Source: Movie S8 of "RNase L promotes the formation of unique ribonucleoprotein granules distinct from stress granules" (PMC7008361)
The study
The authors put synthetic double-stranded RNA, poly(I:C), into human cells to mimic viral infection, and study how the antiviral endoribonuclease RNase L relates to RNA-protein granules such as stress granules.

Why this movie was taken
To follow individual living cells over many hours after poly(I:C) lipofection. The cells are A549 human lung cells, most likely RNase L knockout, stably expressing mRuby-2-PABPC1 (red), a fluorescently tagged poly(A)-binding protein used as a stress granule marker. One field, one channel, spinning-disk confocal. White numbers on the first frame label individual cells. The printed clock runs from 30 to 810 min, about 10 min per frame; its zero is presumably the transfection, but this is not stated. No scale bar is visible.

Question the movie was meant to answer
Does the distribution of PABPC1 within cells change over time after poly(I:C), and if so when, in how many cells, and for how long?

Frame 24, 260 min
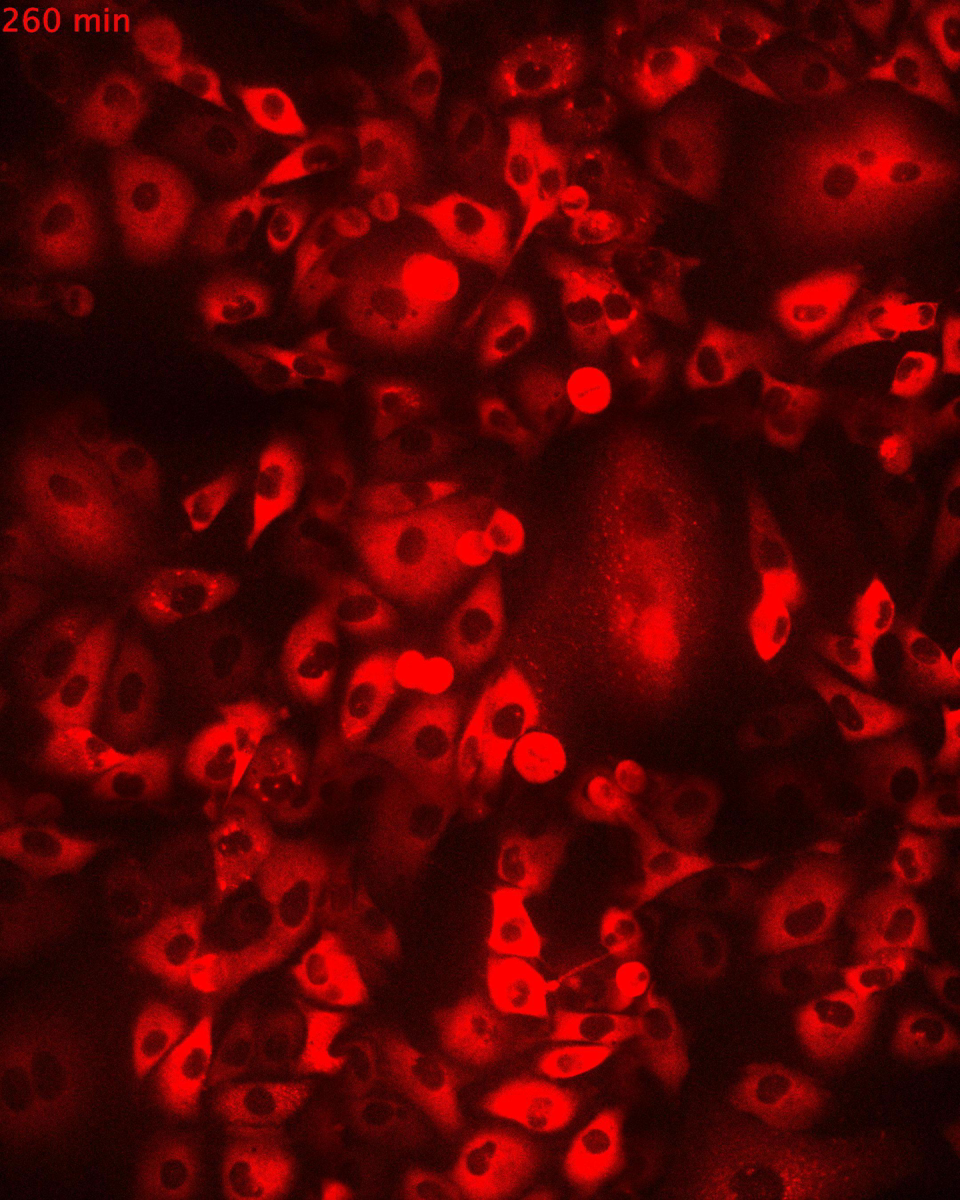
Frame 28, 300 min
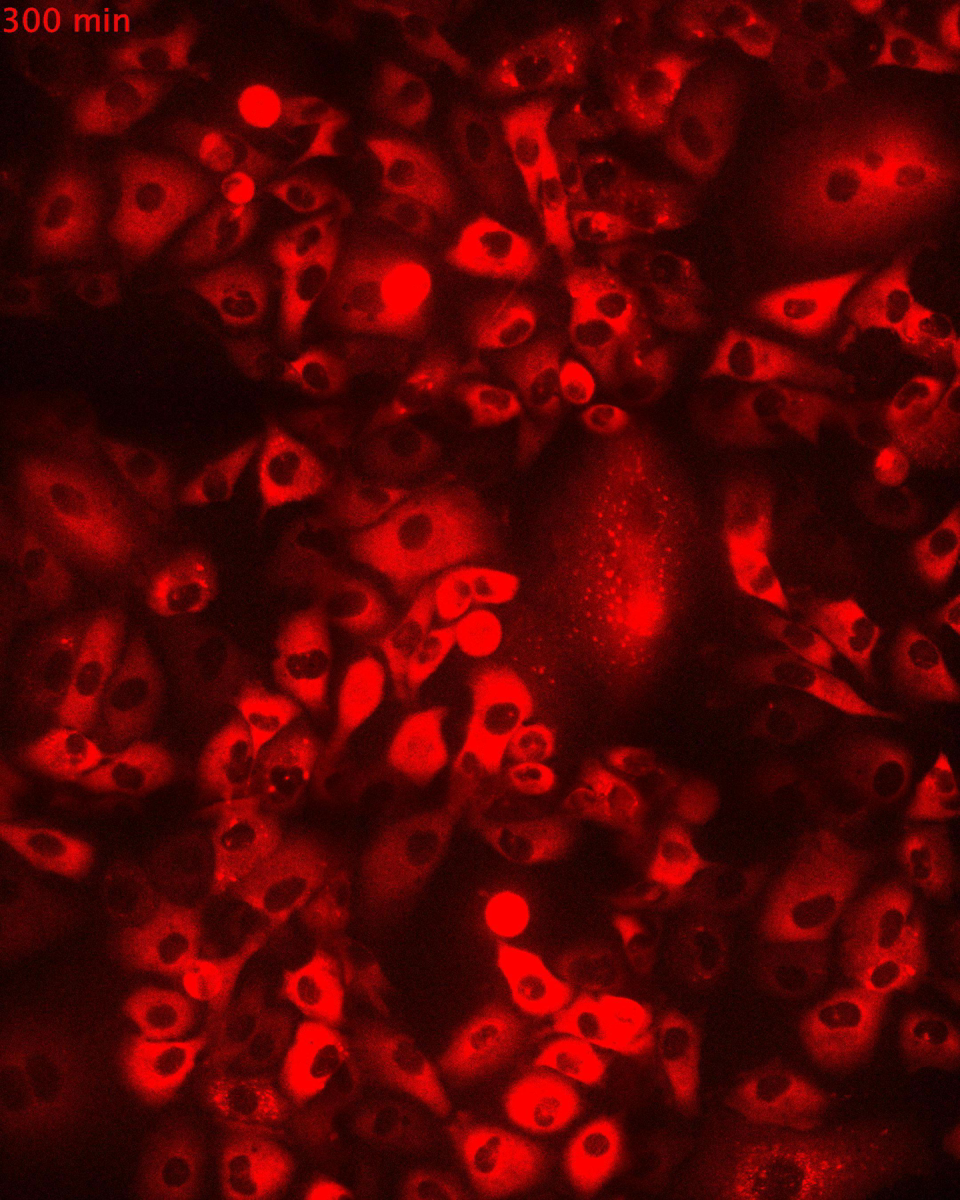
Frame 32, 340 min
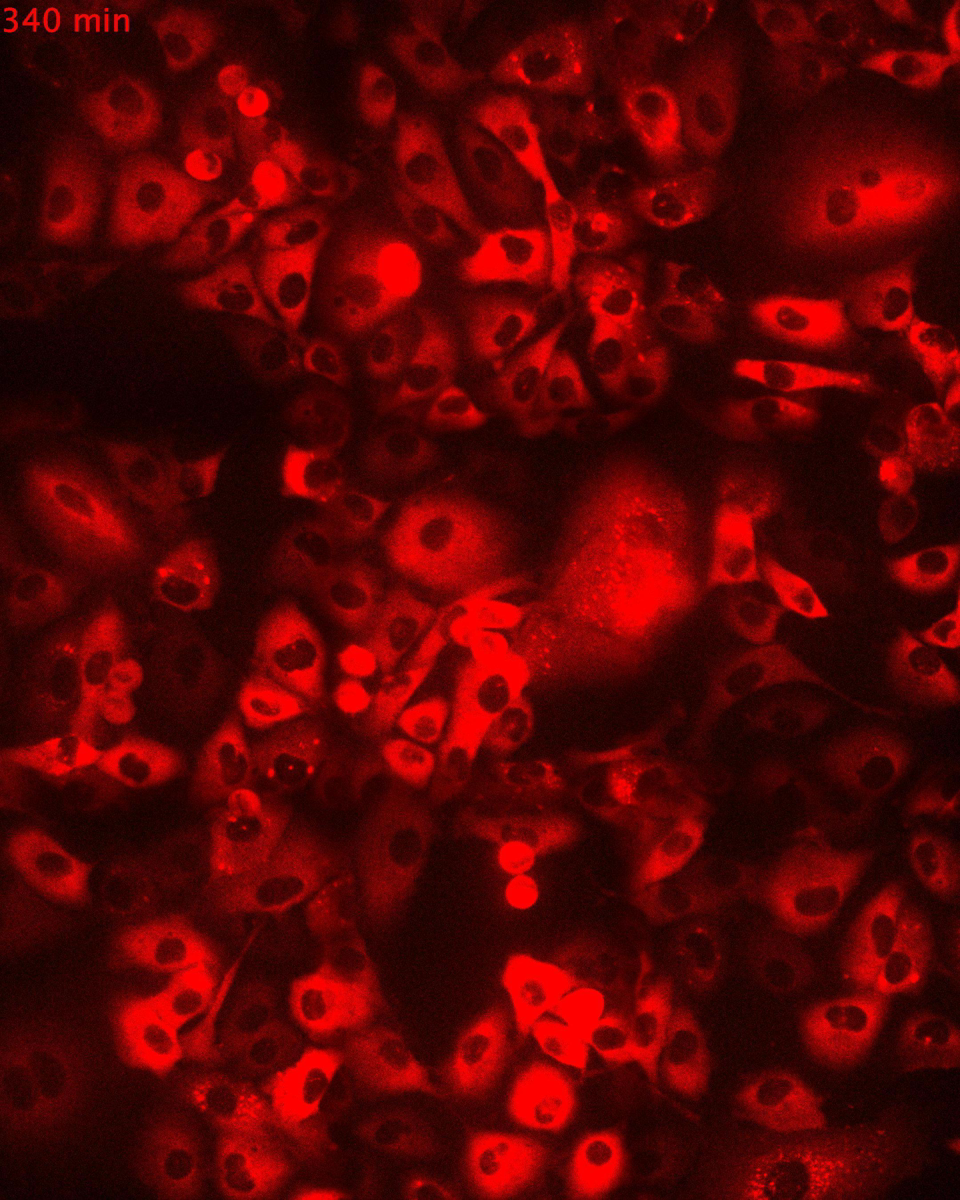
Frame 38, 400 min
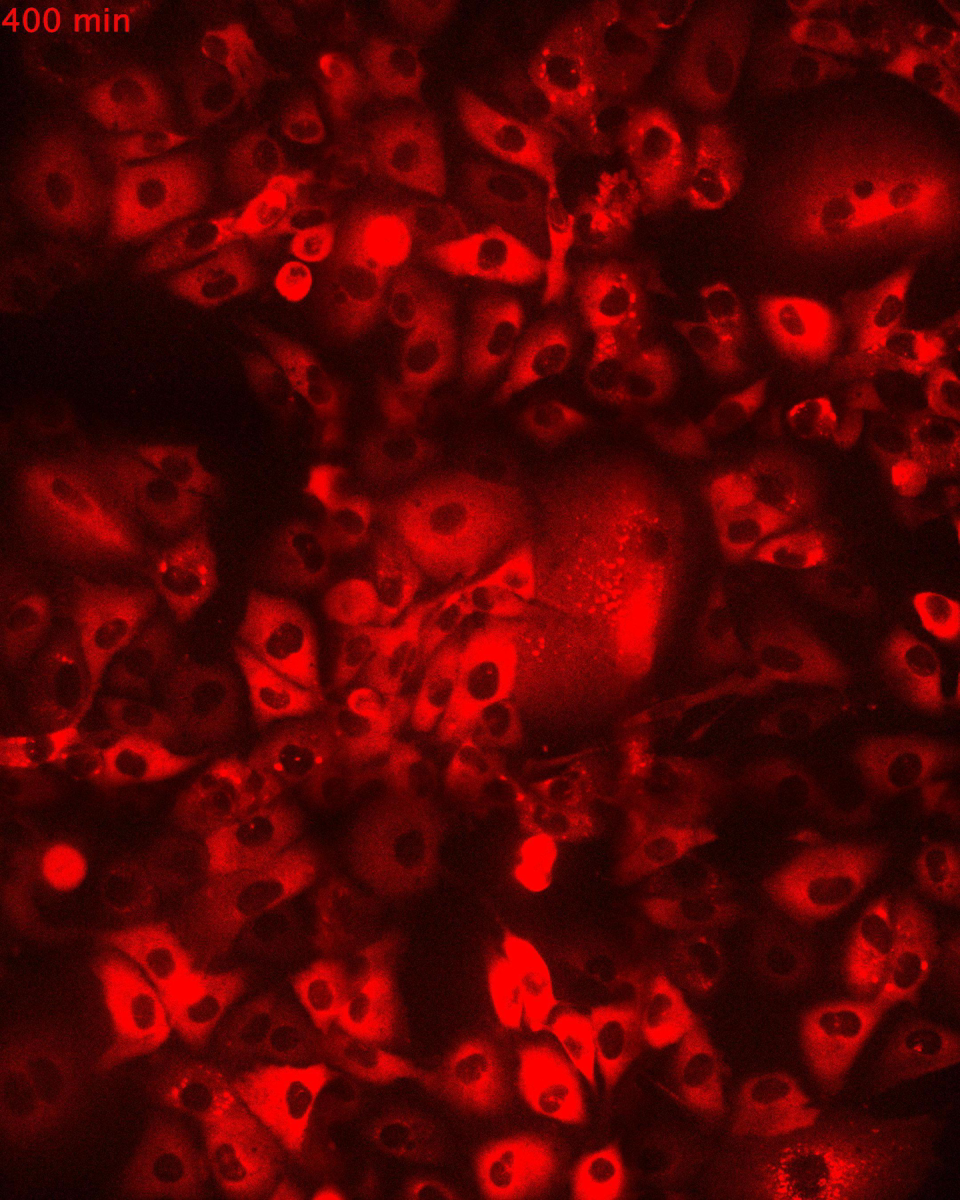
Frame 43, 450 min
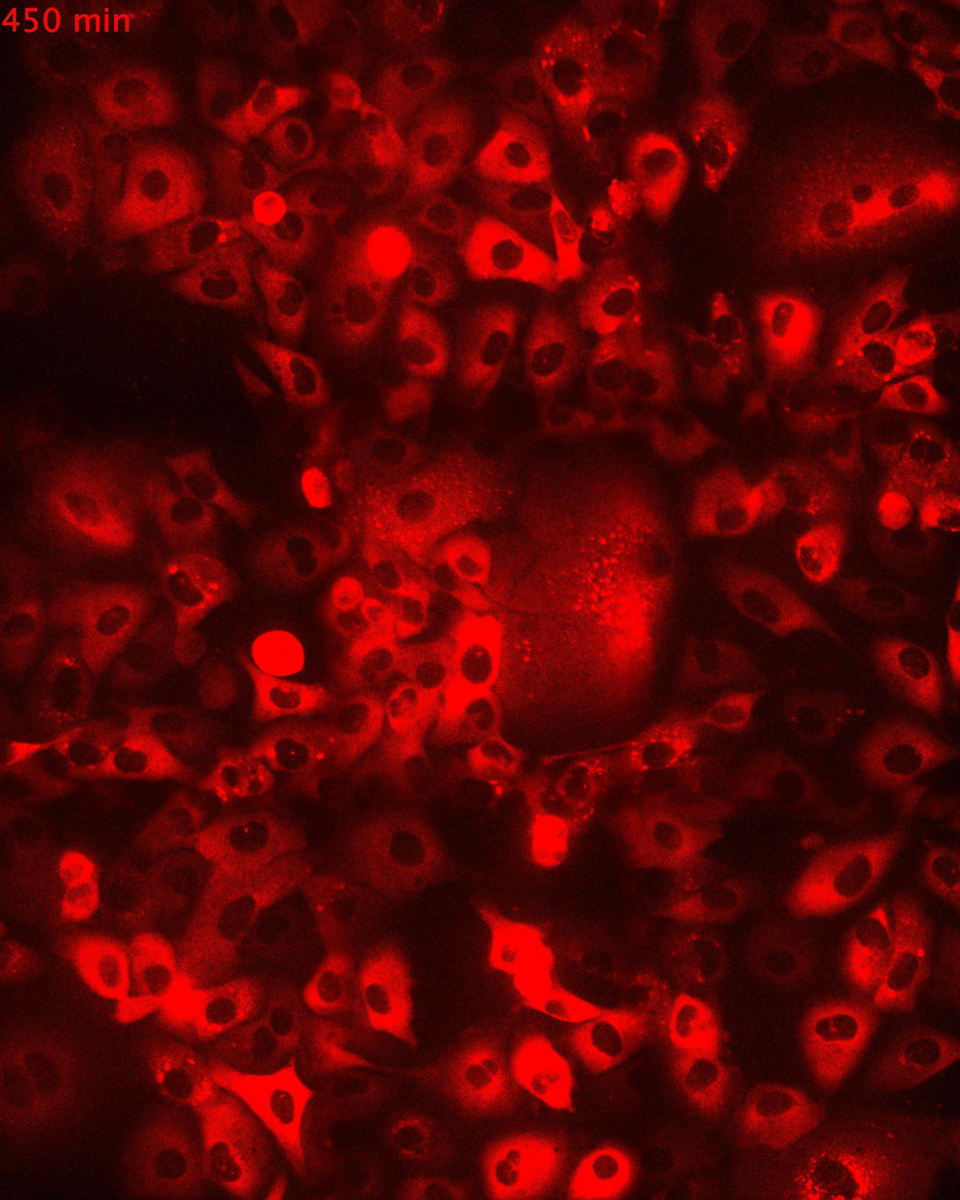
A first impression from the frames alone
Granules dissolve in cells that may lack GADD34. Seen: PABPC1 foci disappear in several intact cells whose nuclei remain sharply outlined, so focus drift is a poor explanation. Established: GADD34 induction is a major route for eIF2α dephosphorylation, and CReP is a constitutive alternative. Inference: the genotype is uncertain, and the double knockout is a serious candidate. If it is the double knockout, dissolution must use another route, such as CReP, decay of the dsRNA or PKR signal, or chaperone or autophagy clearance of granules.

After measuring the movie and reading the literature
Granules dissolve in several cells, genotype still unproven
Six cells in this movie (four named by the first reader and two ordinary-sized ones found later) lose their stress granules while staying intact; file order suggests the cells lack both RNase L and GADD34, but my small cell counts do not confirm that, and the paper already plots how often granules dissolve in each line.

When cells sense double-stranded RNA, PKR phosphorylates eIF2alpha, translation stops and stress granules form. GADD34 helps reverse this. The first reader saw granules vanish in four cells and asked whether those cells lack GADD34.

The disappearance is real. Spot counts rise and fall in the central giant, upper-right giant and upper-left cell. In the low-right cell the spot count is contaminated later, but granularity falls from 0.124 to 0.076 between frames 43 and 48. Granule-bearing neighbours keep their foci in the same frames, a non-responding giant stays at 0-6, and the nuclear edge does not blur. Two ordinary-sized cells also lose their granules, making six in all.

The genotype is not proven. File order favours the double knockout: 443959, 443960 and 443961 fit Movies S5, S6 and S7, so 443962 would be S8 and this movie S9. The main file's number is not given and no legend is available. I tested the phenotype with one rule in both movies, seeding granule-rich spots at frame 48 and following them. Among seeds I could judge, 4 of 9 dissolved here and 3 of 6 in 443962. The tracking was imperfect and the numbers are small, but this gives no support for a difference, and it goes against my first statement that most cells here persist. Dissolvers in 443962 seemed faster, about 50-130 against 170-250 min, but those cells were chosen by eye. I put the double knockout at about 70%.

The paper already holds the essential result. Figure 4H plots disassembly in about 72% of single-knockout and about 7% of double-knockout cells, and Figure 4G shows longer foci times in the double knockout. The passages read say GADD34 promotes disassembly and do not discuss the remainder. About 7% would be roughly five cells here; six found without a full census is either slightly more than expected or a sign that this is the single knockout.

The mechanism is untested. If GADD34 is absent, CReP could act, since it rises in GADD34-null cells after ER stress, or the dsRNA-PKR signal could fade. If GADD34 is present, this is ordinary recovery. The idea that only giant cells dissolve fails: two ordinary-sized cells do so, and the upper-left cell has an ordinary nucleus. What would settle it is the movie legend, then a blinded census of both movies.

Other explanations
1. Main movie is the single RNase L knockout (S8) and this is ordinary GADD34 recovery: about 28%; supported by the equal seed fates (4 of 9 against 3 of 6), opposed by file order. 2. Wild type: about 2%; nuclei stay dark, unlike 443960. 3. Within S9, a few cells retain GADD34: about 10%; the blot in Fig. 4F shows no band but cannot exclude rare cells. 4. Within S9, autophagy or chaperone clearance: about 10%, untested. 5. Focus drift or bleaching: below 3%. 6. Dissolution is special to giant cells: rejected as a rule; cells near (564, 92) and (622, 302) are ordinary in size.

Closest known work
PMC7008361 (source, opened): the nearest; same cells and movies, already plots disassembly in both genotypes, including the double-knockout minority. What is left as new is only frame-by-frame examples. PMC9388085 (opened by keyword): RNase L-KO cells resume translation and disassemble SGs through GADD34, and can re-form them; no GADD34-null dissolution in the passages read. PMC3355096 (opened by keyword): CReP has some functional redundancy with GADD34 in poly(I:C)-treated MEFs; no live granule dissolution in passages read. PMC10743859 (review, opened by keyword): GADD34-lacking cells partly compensate by raising CReP, with delayed recovery after ER stress. PMC5520719 (abstract only): GADD34 and/or CReP limit SG maintenance in neurons.

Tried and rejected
Withdrawn from the first version: "most cells persist", "almost certainly double knockout", the giant-cell lead, and P2 as a persister. Each rested on cells picked by eye and failed the seeded test or the follow-up views. Automatic end counts in a check were not used as fates because tracking slipped onto neighbours and debris and some seeds were nuclear texture; fates were judged from the panels. Cell near (693, 728) is ambiguous: foci blur under a bright dying neighbour and texture returns. Whole-field spot counts are confounded by debris. Automatic nuclear areas failed for several cells. In 443962, cells A and E fall only to about half (22 to 10, 18 to 8-10). A full census of all 133 cells was not done.

